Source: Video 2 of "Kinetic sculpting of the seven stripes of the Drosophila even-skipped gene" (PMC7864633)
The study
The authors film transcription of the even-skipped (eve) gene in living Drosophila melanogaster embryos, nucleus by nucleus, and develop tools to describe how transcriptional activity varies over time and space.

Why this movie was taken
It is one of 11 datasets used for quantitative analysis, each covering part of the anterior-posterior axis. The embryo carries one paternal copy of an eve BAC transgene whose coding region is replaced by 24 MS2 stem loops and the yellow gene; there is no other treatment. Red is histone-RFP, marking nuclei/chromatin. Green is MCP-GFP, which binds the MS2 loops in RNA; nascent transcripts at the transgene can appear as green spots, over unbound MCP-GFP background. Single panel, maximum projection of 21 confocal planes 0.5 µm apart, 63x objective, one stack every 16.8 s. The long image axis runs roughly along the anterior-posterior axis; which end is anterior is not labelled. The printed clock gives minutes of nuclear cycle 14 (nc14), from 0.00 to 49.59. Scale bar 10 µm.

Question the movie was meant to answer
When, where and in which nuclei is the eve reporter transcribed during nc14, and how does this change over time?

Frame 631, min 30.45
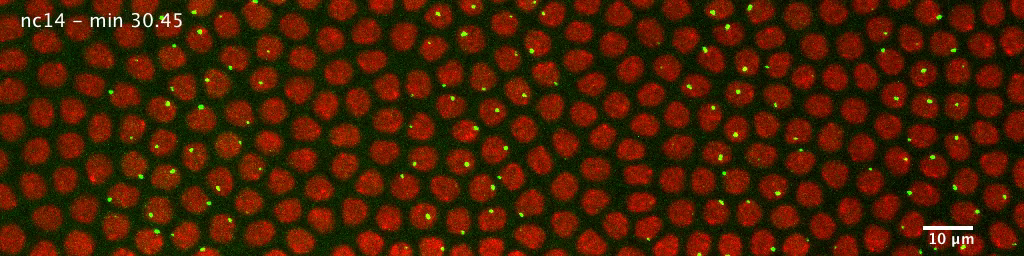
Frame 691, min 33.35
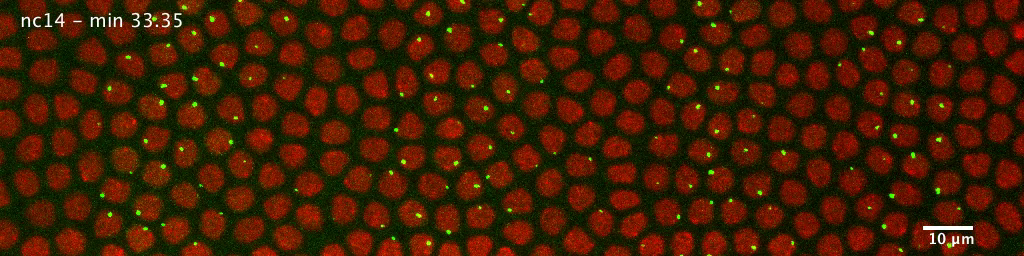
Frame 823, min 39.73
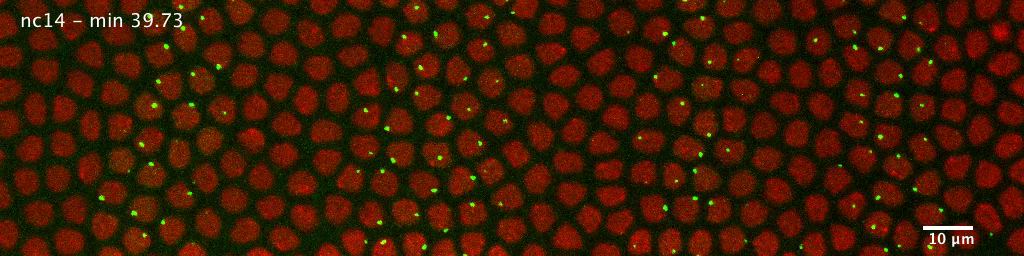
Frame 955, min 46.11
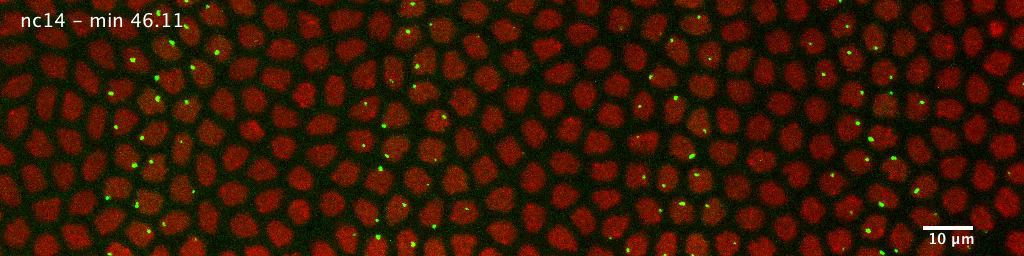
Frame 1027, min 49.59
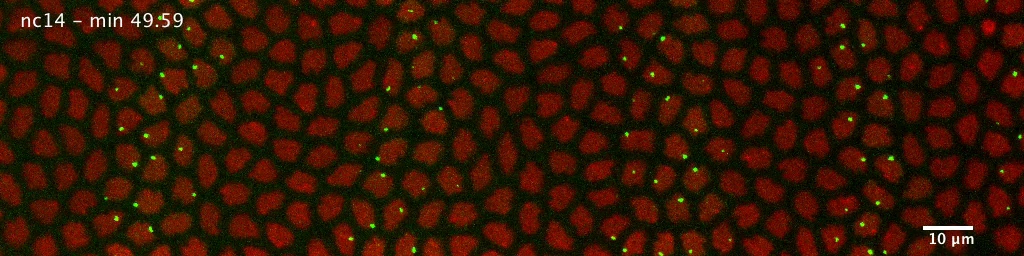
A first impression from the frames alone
Stripe-flank nuclei that had gone silent restart almost together at about 43-45 min. Frames: four neighbouring nuclei in the close-up are all transcribing earlier (between about 29 and 39 min). At 40.9 min none has a clear MCP-GFP spot, and at 42.3 min there are at most faint ones. Two or three have bright spots at 43.8 min and all four by 45.2 min; they stay on to 46.7 min and most are still on at 49.6 min. One of them had been dark from about 35.4 min. Elsewhere in the movie neighbours usually switch out of phase, so a shared restart stands out, and it happens while other stripe flanks are losing nuclei. Inference: a second regulatory input may take over at this border. From other work, the eve locus has a late autoregulatory element that takes over from the stripe-specific enhancers. Chance alignment of four bursty promoters is the main alternative.

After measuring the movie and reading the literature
Three edge nuclei resume a gene nearly together
In one fly embryo, three neighbouring nuclei at the front edge of the first even-skipped stripe went dark and then switched the gene back on within about 1.5 minutes, but independent random bursting can produce such a cluster, and it was not seen in the four other embryos that could be checked.

What could not be tested comes first. No movie here removes the late enhancer or shows Eve protein, and I did not run a fitted two-state simulation, so the cause of these restarts is not shown.

The restarts themselves are real. The nuclei lie on the anterior edge of stripe 1. I tracked all nuclei and their spots stack by stack. Three of the reader's four, numbers 207, 217 and 176, were silent for 4.6-7.5 min and returned at 42.6, 42.9 and 44.1 min. The fourth, 153, only dimmed and recovered earlier. A nucleus at the image edge restarted at 42.3 min. The share of the 11 flank nuclei that were on fell to about half at minute 40 and rose to 0.95 at minute 44. Spots elsewhere kept steady brightness, which rules out a focus change. The authors' promoter-state movie appears to show two of these cells starting together, but the third some 2-3 min later.

The case for a common switch is weak. Moving each nucleus's restarts independently in time gives a cluster this large on this flank in about 7% of trials, 2-23% across settings, without correcting for 36 possible flanks. These same nuclei restarted at different times earlier in the movie. Across five embryos, neighbours restart within 1.5 min in 18.2% of pairs, distant nuclei of the same flank in 15.8%. Eight other flanks hold local groups of four or more.

Some measurements lean the other way. Neighbours are slightly ahead at every time window. Two of five movies, this one included, show excess neighbour pairing under a coarser null. The restart rate on this flank peaks at 42-44 min, from three events. Groups on other flanks could themselves be coordinated; seven nuclei within two minutes in EVE_D10 deserve a look.

In the four other embryos with stripe 1, none repeats the cluster. Each has one or two flank restarts near 42-43.5 min, five of twelve late events, but that becomes two of eight under stricter settings. Restart rate on other stripes' anterior flanks climbs gradually in those embryos, not as a step, and does not climb in this one.

The source paper already describes nuclei as bursting at random, and activity as flowing across stripe flanks, less so in anterior stripes. I did not find this cluster discussed, though Figs 4 and 5 were read only as legends. A timed enhancer takeover is reported for ftz. For eve stripe 1 it remains a guess: I put chance alignment at about 72% and the timed shared restart at one in ten.

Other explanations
1. Local shared input at the border (a repressor or activator that lapses and returns), in this embryo: about 18%. For: 207, 217 and nucleus 0 were dark together for about 5 min; the excess pairing above. Against: 3 of 11 flank nuclei never went off, earlier restarts were staggered, and adjacency adds little. The input itself was not imaged.
2. Timed takeover by the late (autoregulatory) element: about 8%. For: anterior-flank restart rate of stripes 2 and beyond in the four other movies rises from 0.04 to 0.16 per min between 26-28 and 44-46 min; 5 of 12 stripe-1 flank restarts after 36 min in the other embryos fall at 42-44.3, about 2 expected if uniform. Against: that rise is gradual and absent in D1 (0.02-0.16, no trend); the 5 of 12 becomes 2 of 8 with a stricter off threshold or longer silence; stripe-1 anterior rate in the other movies is 0.11 at 42-44 and 0.02-0.05 after. Untestable with these movies.
3. Focus, gain, tracking or display artefact: about 2%. Always-on spots are flat, and the authors' separate pipeline shows the restarts.

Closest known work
PMC7864633 (opened): nearest. Same embryo; reports random bursting of nuclei and expression flow at stripe flanks. Left over: the near-joint restart of three stripe-1 border nuclei at 42.6-44.1 min, in one embryo, not discussed in the parts read.
PMC10373528 (opened, passages): ftz autoregulatory enhancer is activated by timing and maintains the boundary choice. Same idea as the reader's; different gene, with single enhancers measured.
PMC10948998 (opened, keyword passages only): eve live imaging under changed Kruppel dose; no matching passage on a late element or reactivation.
PMC5402966, PMC12752513 (search result only, not opened): model of eve stripe 2 bursting; ftz stripe-specific and seven-stripe elements.

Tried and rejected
Focus or gain change (flat always-on spots). Missed faint activity (true for 153, not for 207 or 217). First nearest-nucleus assignment gave false gaps in 153, 79 and 128, corrected in a check. Common clock time across embryos: 5 of 12 events, but 2 of 8 with stricter settings. Neighbour synchrony: positive in 2 of 5 movies under a coarse null that mixes flanks, small under a same-flank comparison. Label-text streaks were excluded from the flank analysis. Late anterior gain as a cause was dropped: D1 shows no such trend, and the paper says the effect is smaller in anterior stripes.

